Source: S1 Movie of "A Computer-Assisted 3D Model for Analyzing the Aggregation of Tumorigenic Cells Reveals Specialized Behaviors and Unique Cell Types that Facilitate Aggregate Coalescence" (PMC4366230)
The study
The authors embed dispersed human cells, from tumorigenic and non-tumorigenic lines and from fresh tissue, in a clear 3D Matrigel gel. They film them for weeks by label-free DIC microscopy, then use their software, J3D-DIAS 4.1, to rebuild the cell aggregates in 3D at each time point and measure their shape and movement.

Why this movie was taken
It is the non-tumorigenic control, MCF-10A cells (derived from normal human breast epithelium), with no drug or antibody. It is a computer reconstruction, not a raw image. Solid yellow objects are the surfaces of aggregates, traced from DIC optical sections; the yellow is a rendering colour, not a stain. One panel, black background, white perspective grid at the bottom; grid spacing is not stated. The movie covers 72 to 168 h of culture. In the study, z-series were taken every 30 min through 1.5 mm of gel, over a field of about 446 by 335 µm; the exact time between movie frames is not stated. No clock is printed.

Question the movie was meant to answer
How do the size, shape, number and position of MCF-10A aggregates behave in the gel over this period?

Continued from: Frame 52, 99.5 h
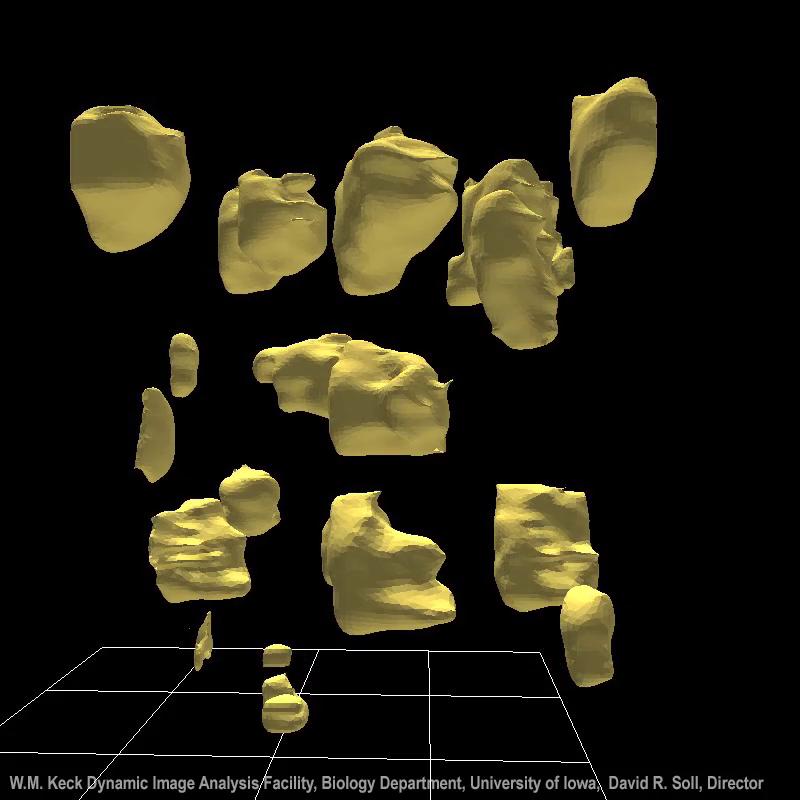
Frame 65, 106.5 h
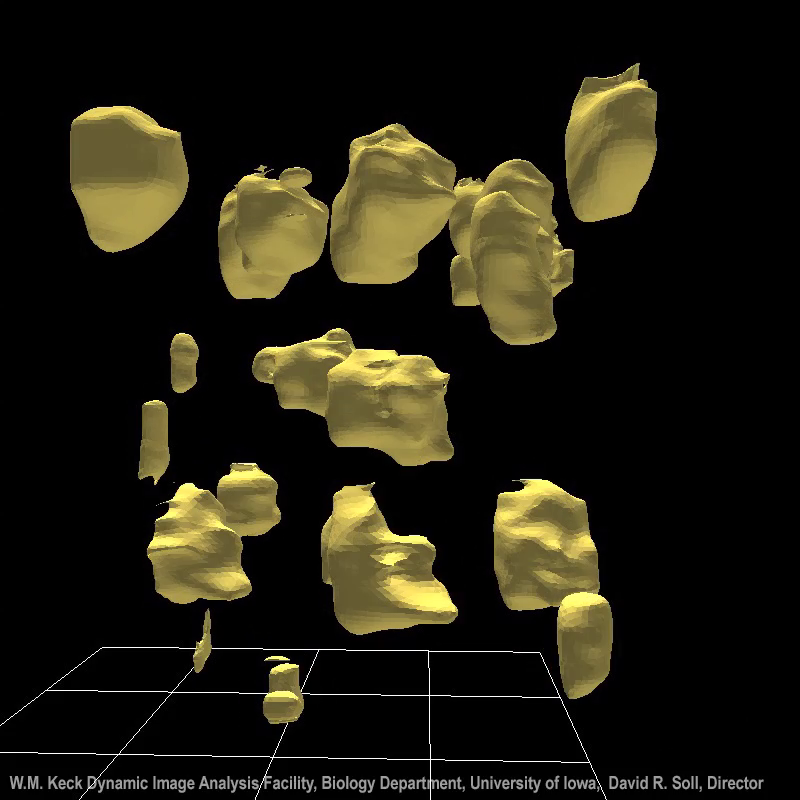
Cells in the upper cluster have again closed the gap to the central upper aggregate. The outlines meet from 101.1 h, and by 103.3 h a shoulder at the cluster's rear lies against that neighbour's upper corner and stays there. These two also met in this view for about 17 hours before separating at 93.6 h, so five hours of renewed contact is no proof of adhesion. Surface cells probably spread across the gel, but overlap in depth remains possible, and the main bodies have not merged.

The small aggregate below the right-hand one advances by 100.6 h, with its outward margin splitting into two fingers that are most distinct around 102–103 h. The notch between them then fills, and after 105.4 h the front pulls in quickly, leaving a smooth body roughly where it began. Lost front adhesion with continued actomyosin contraction would fit; the resumed migration produced no lasting net displacement.

The larger mid-field aggregate gradually pushes out a lower corner that persists from 103.3 h, more consistent with anchored spreading than its flickering spikes.

The front-most body swings toward the right-hand aggregate's side around 101–105 h, then narrows and shortens by 106.5 h, while its flat cap and foot stay in place. The swing suggests traction on the matrix by the body itself.

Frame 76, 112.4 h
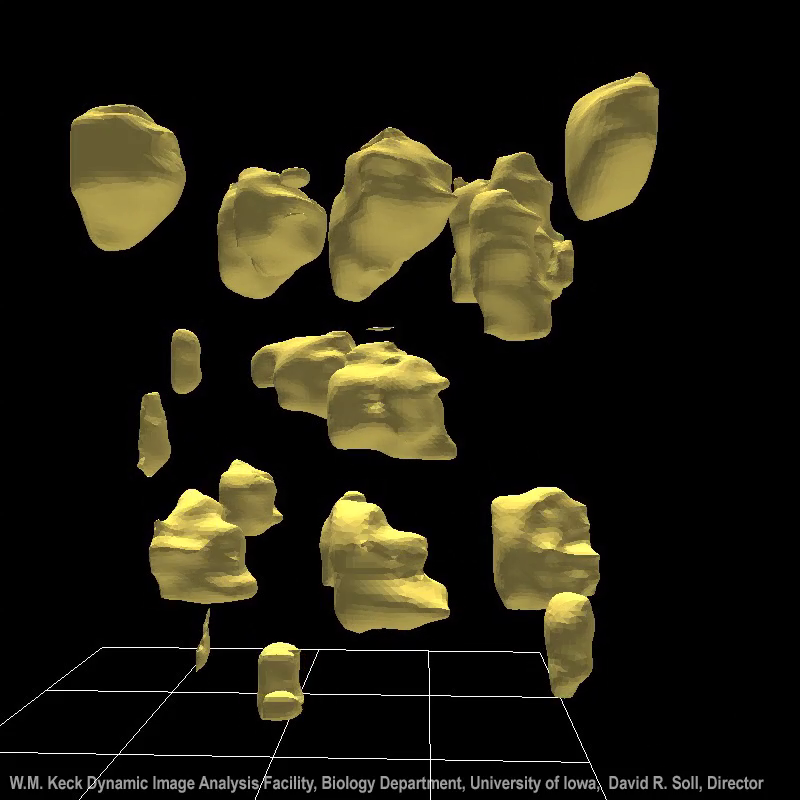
The cells of the front-most aggregate are extending its body again. It swings back from the right-hand aggregate's side, rises to meet the flat cap in this view at about 108.7 h, and then stands as a single full column. The cap has stayed in one place throughout, so this is cells spreading or rearranging behind a static body, not a fragment being reabsorbed.

The small aggregate below the right-hand one holds still until about 109 h, then backs steadily beneath its larger neighbour by roughly a third of its width. Both margins move together, so this is whole-body migration, probably integrin traction with the front now facing the other way.

The lobed aggregate fills its cleft by 108.7 h and partly reopens it by 111.4 h, favouring reversible protrusion over stable adhesion there. The central upper aggregate again draws out a tapered lower end, yet keeps its apparent contact with the cluster, now about 11 hours old. Adhesion is possible, but the bodies have not fused.

Its other neighbour loses much of the fold between its two lobes, perhaps as cells compact across it.

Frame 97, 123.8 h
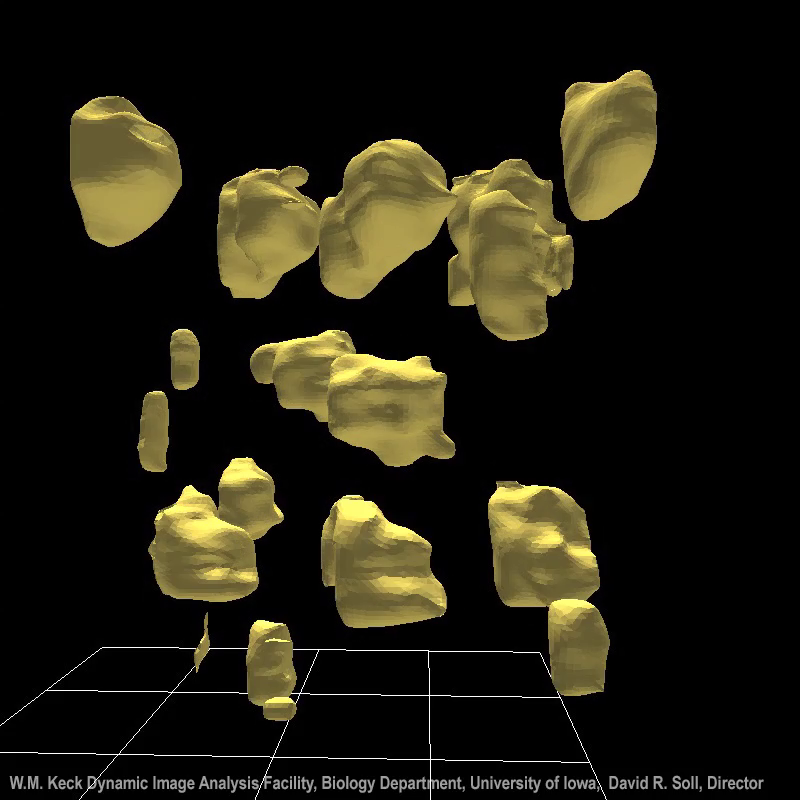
The cells keep remodelling their aggregates in place, and over 11 hours none clearly enlarges or fuses. The summed projected area stays within about 4%. That leaves little sign of net growth, although a surface view could miss modest gains from division.

The central upper aggregate broadens its lower flank toward its other neighbour. The gap closes in this view by 115 h, as it had before 93 h, and stays closed, while the apparent contact with the cluster reaches about 23 hours. Such durable contacts could reflect E-cadherin adhesion between spreading surface cells, though depth overlap is not excluded. That neighbour's fold has deepened again, so the compaction I suggested was reversible.

The small aggregate below the right-hand one widens its tapered end by 116.2 h, then pushes its outer margin farther out while its rear barely moves: spreading rather than whole-body migration. The larger mid-field aggregate forms a lower bulge by 118.4 h that persists, probably anchored to matrix.

The front-most body shortens around 120 h, then extends taller and shifts toward the lower-left aggregate, standing almost clear of the flat foot by 123 h. The foot has not moved, so it is probably a separate static body rather than an attachment. The lobed aggregate's cleft stays open, crossed by a flickering shelf, until about 119.5 h and has largely filled by 123.8 h.

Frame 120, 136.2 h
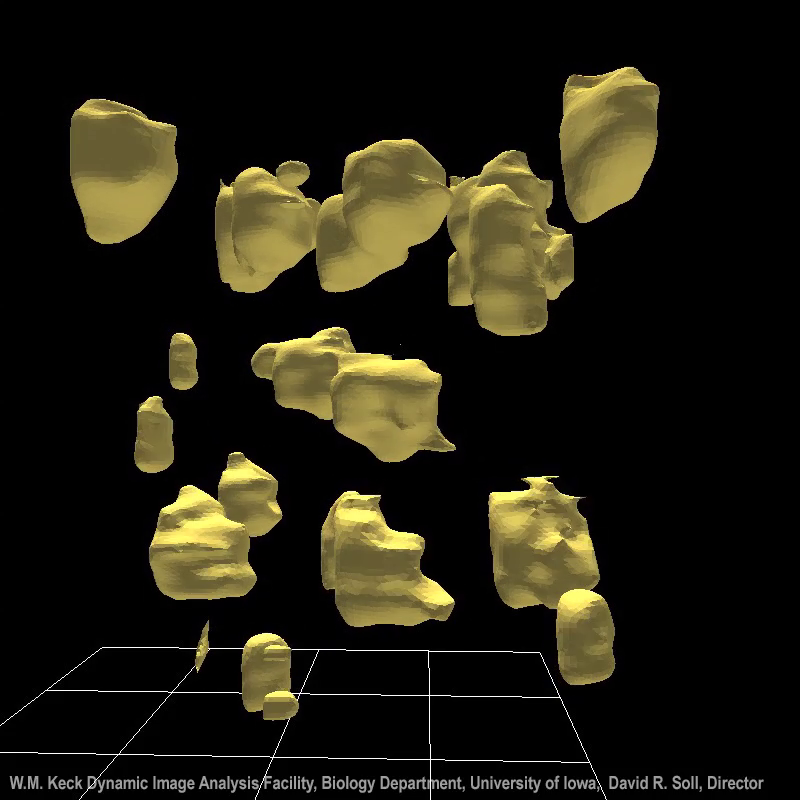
The cells still show no sign of net growth or fusion, but they are deepening the creases between parts of their aggregates. The lobed aggregate's cleft reopens by about 126 h, closes to a steep step after 129.7 h, and its lower lobe narrows to a point. The filling I reported was therefore another temporary state. The central upper aggregate gradually cuts a fold between its lower lobe and main body, probably by local contraction or cell rearrangement. Its apparent contacts with both neighbours persist, now about 35 hours with the cluster.

The front-most body drifts toward the right-hand aggregate's side until about 130 h, then reverses past its start. The flat foot in front of it does not move, and the body's own rounded base shows beside the foot by about 135 h, so the whole body is translocating past a static object rather than pivoting on an anchored foot. Alternating traction on the matrix fits.

The small aggregate below the right-hand one moves out until 125.9 h, slips back by 128.6 h, then rounds up and settles slightly outward of where it began, consistent with rear retraction. The larger mid-field aggregate keeps its lower corner, thinned to a pointed process. Flat shelves atop the right-hand aggregate come and go, probably tracing errors.

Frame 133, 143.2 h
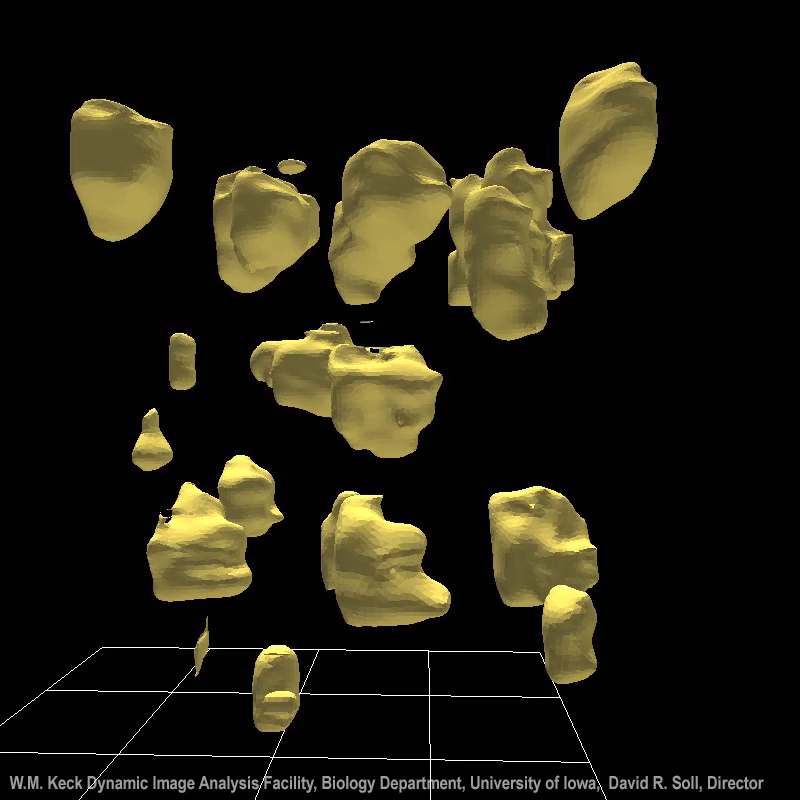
The cells are giving up some of their outlying attachments, still without clear growth or fusion. The larger mid-field aggregate's pointed lower process thins from about 138 h and is then traced only intermittently. Its tip stands apart at 140.0 h, drops out at 141.6–142.1 h and reappears in the same place at 142.7 h, while the body barely moves. A thin adherent process or tip probably remains, near the limit of tracing, so full retraction is not shown.

The central upper aggregate draws its lower lobe inward and downward, opening a gap to one neighbour from 138.3 h that is clear by 140.0 h. This weakens my reading of stable E-cadherin adhesion there; its apparent contact with the cluster persists, now about 42 hours old.

The small aggregate below the right-hand one backs steadily beneath its neighbour after 138.3 h, another whole-body reversal. The front-most body hangs to one side of the flat foot, its own base reaching past it at 140.0 h, then moves back behind the foot by 143.2 h. The foot again stays put, which fits whole-body movement past a static object. The lower tiny body shrinks to a narrow-necked flask, through contraction or lost tracing.

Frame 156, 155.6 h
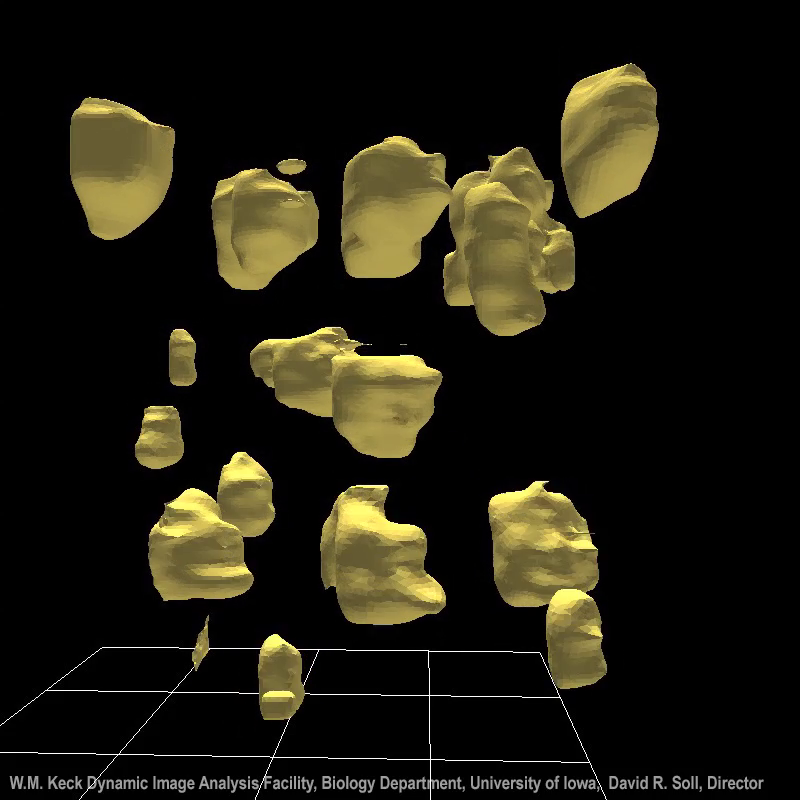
The cells are still pulling in outlying lobes, again without clear growth or fusion. The central upper aggregate withdraws its lower flank from about 147.5 h, and by 155.6 h its lower end has shortened to a blunt edge and its fold is mostly gone. The gap to its other neighbour widens until about 152 h, probably because adhesions there released while actomyosin contracted. Its apparent contact with the cluster survives, now about 54 hours old, so adhesion there remains plausible.

The front-most body thins and shifts toward the right-hand aggregate's side by 149.7 h, then broadens and moves back behind the flat foot by 155.6 h. The foot has still not moved, so the body is again travelling past it.

The small aggregate below the right-hand one fills its waist, extends a lower corner and moves outward by about a quarter of its width by 151.3 h, then slips roughly halfway back, keeping a small outward gain.

The lower tiny body regains its width by about 145 h, within two hours, so its flask shape was reversible contraction or lost tracing. A thin trace at the old site of the larger mid-field aggregate's lower process flickers from 148.6 to 155.1 h, sometimes joined to the body. A fine adherent process probably persists there, close to the limit of tracing.

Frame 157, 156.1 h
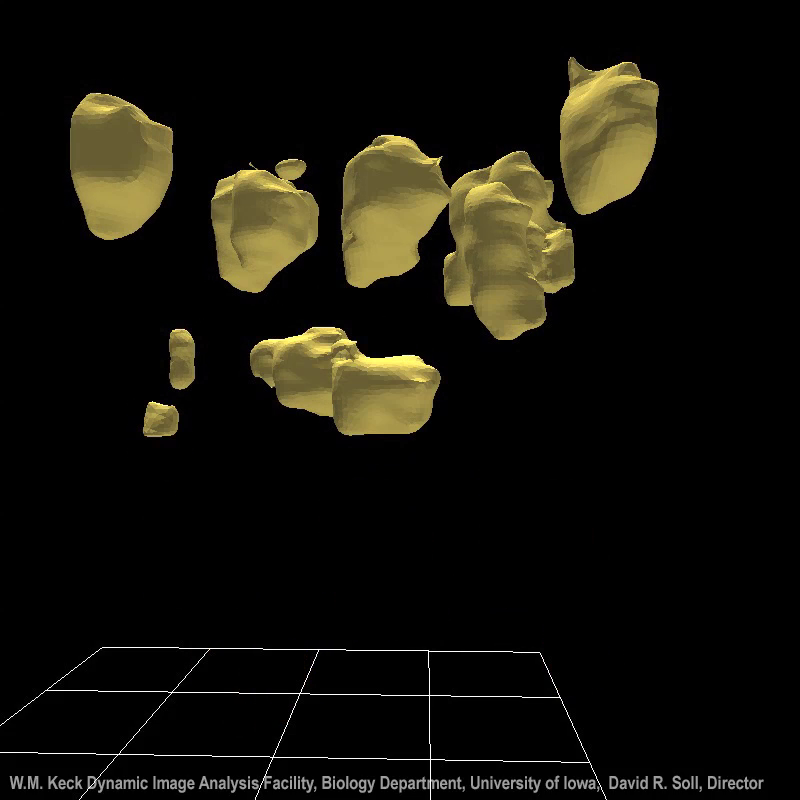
The cells have almost certainly not died or left: the reconstruction has lost the deeper part of the culture. Within half an hour the lower-left aggregate and its small neighbour, the lobed aggregate, the right-hand one and its small companion, and the front-most aggregate all vanish together. The larger mid-field aggregate and the lower tiny body are cut off with flat bases at about the same level. Apoptosis or detachment would strike aggregates individually over hours and leave fragments, and migrating cells would not stop along one plane. Missing or untraceable optical sections fit better, so the drop in number and volume says nothing about survival.

The upper aggregates hold their places, which argues against the gel collapsing or slipping. The central upper one keeps its apparent contact with the cluster, while its blunt lower end becomes slanted with a longer corner, too brief a change to call re-extension. The far upper aggregate gains a spike, either a protrusion or mistracing.

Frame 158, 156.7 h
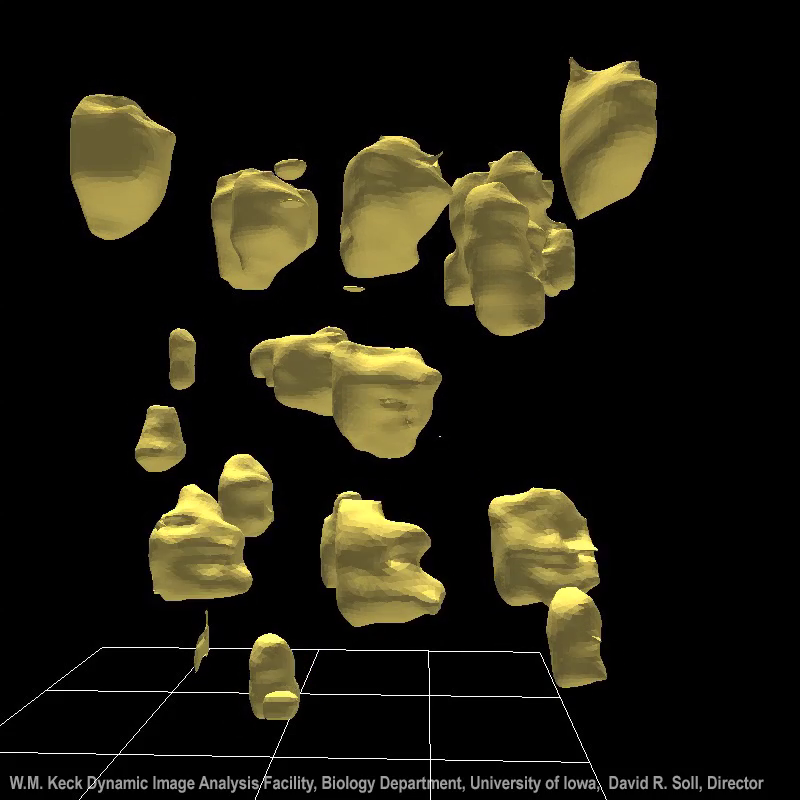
The cells of the deeper culture were there all along: every aggregate that vanished half an hour ago is back in its earlier neighbourhood, and the mid-field aggregate and lower tiny body have regained their rounded bases. No cell could die, leave or regrow that bulk and return within an hour, so missing optical sections now explain the gap firmly. Number and volume should be compared across it, not within it.

The lobed aggregate keeps its pointed lower lobe, but its cleft is deeper than just before the gap and deeper than at any time since about 129 h. Its surface is therefore still cycling through filling and reopening, or its tracing is still varying, rather than holding one arrangement. The front-most body again stands behind the flat foot, which returns in exactly its old place, as does the thin blade below the lower-left aggregate that has been there since the first hours.

The central upper aggregate loses the longer corner, leaving a thin sliver beneath, so that corner was probably retracting or poorly traced rather than re-extending; the apparent contact with the cluster remains.

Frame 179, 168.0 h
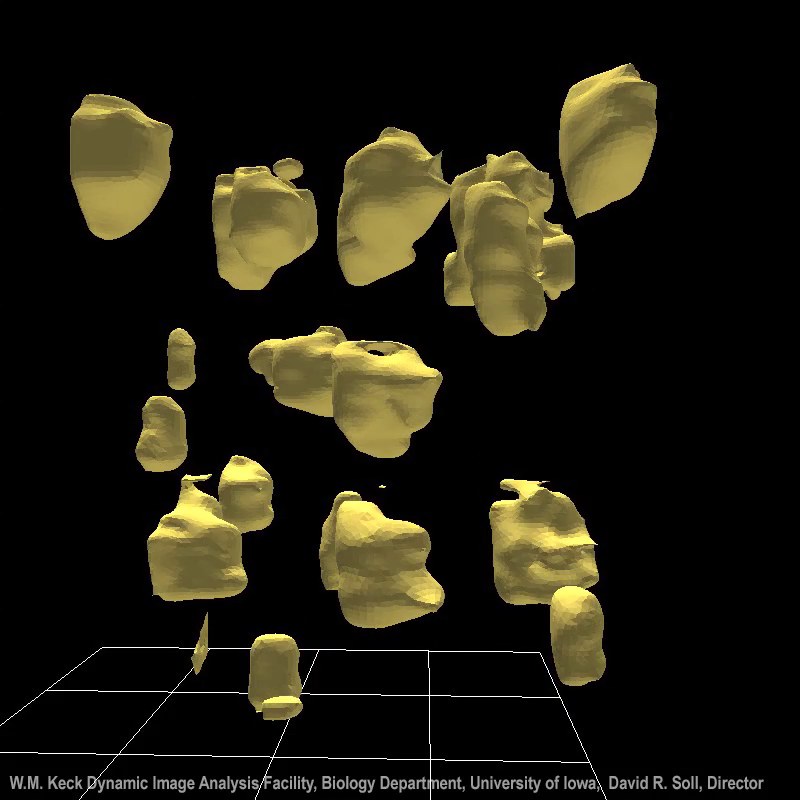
The cells end the week still remodelling in place: the large aggregates keep their neighbourhoods, with no clear growth or fusion. The lobed aggregate's notch shallows by 158.3 h and then varies, although the lower lobe stays pointed. The central upper aggregate extends its lower corner, loses it, then re-extends it by 162.6 h and keeps it, consistent with renewed grip on the matrix. Its outline has met the cluster since 101 h, apart from a hairline gap at about 159.5 h, yet in 67 hours the bodies have not drawn together.

The front-most body moves to one side by 162.6 h and returns, while the flat foot stays where it has been all along. The lower tiny body broadens at its top and lengthens, gaining about a quarter in projected area since 156.7 h, probably by spreading, though division is possible.

The larger mid-field aggregate opens at its top from 162.6 h, as it did in passing around 143 h. This is probably an incompletely traced surface, not evidence of a lumen.

Overall, these non-tumorigenic cells look locally motile but slow to coalesce; modest proliferation remains untested without measured volumes.

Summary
MCF-10A cells in Matrigel hold together as aggregates, probably through E-cadherin, while surface cells probably use actin protrusion, integrin grip and actomyosin contraction to reshape them. At 72 h about a dozen sizeable aggregates were already present. By 82.8 h the tiny bodies had become two rods, probably by joining, though spreading and better tracing also fit, and the lower-left aggregate had enlarged. Summed projected area rose by about 14% between 75 and 101 h, then drifted down by about 6%, while surfaces kept changing. The lobed aggregate's notch filled and reopened repeatedly. The small aggregate below the right-hand one moved outward and back in stop-and-go steps, ending at 168 h a little under half its width from its start. The front-most body moved from side to side past a flat cap and foot that never moved, so these are probably static bodies, not shed or anchored cells. The central upper aggregate met its neighbouring cluster in this view for about 17 h, separated at 93.6 h, then met it again from 101 h, without evident fusion by 168 h. The disappearance of the deeper aggregates at 156.1 h, reversed by 156.7 h, was almost certainly missing sections.

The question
The movie answers it partly. Number and position are clearest: the frames at 72.0, 99.5, 136.2 and 168.0 h show the same main aggregates in the same neighbourhoods, with no unambiguous fusion of large ones. The study's tumorigenic MoVi10 movie contrasts sharply, since most of its large bodies end as one mass. Related work reports that non-tumorigenic lines do not coalesce in this gel, whereas breast tumour lines do after about 100 h [PMC5338862]. The likely exception here is the tiny bodies, four at 73.1 h and two by 82.8 h. Shape is lobed and changeable throughout, without convergence on smooth spheres. Size is less certain: small aggregates enlarge, mainly before 100 h, then plateau, while large ones change modestly and reversibly. The jump in the first hour, about 15% overall, is too fast for growth. Without measured volumes, modest growth cannot be excluded. One viewing angle leaves contacts in depth unresolved, and 156.1 h must be excluded from comparisons.

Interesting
1. Enlargement is mostly early and strongest in small bodies, notably the lower-left aggregate and the rods. This could reflect proliferation followed by growth arrest, as MCF-10A acini show in other basement-membrane cultures [PMC2666639], or spreading and improved tracing. Confidence is low to moderate. Nuclear counts, EdU labelling and volume measurements would separate these.

2. The mid-field, lobed and right-hand aggregates repeatedly project toward the same side, where the small aggregate also made its outward moves. Whole-view drift is unlikely, because the flat foot beside the front-most body stays fixed from about 83 h. A matrix or soluble gradient could orient them, but directional DIC contrast could bias tracing. Confidence in a biological cause is low. Rotating the sample and imaging membrane fluorescence would test it.

3. The central upper aggregate and cluster stay in apparent contact for about 67 h without rounding into one body, after an earlier 17 h contact that came apart. Intervening basement membrane, or matrix anchorage stronger than cell–cell tension, could prevent coalescence. Confidence is moderate that they did not fuse, low on true contact. Rotated 3D views, E-cadherin and laminin imaging, and integrin β1 blockade could test this.

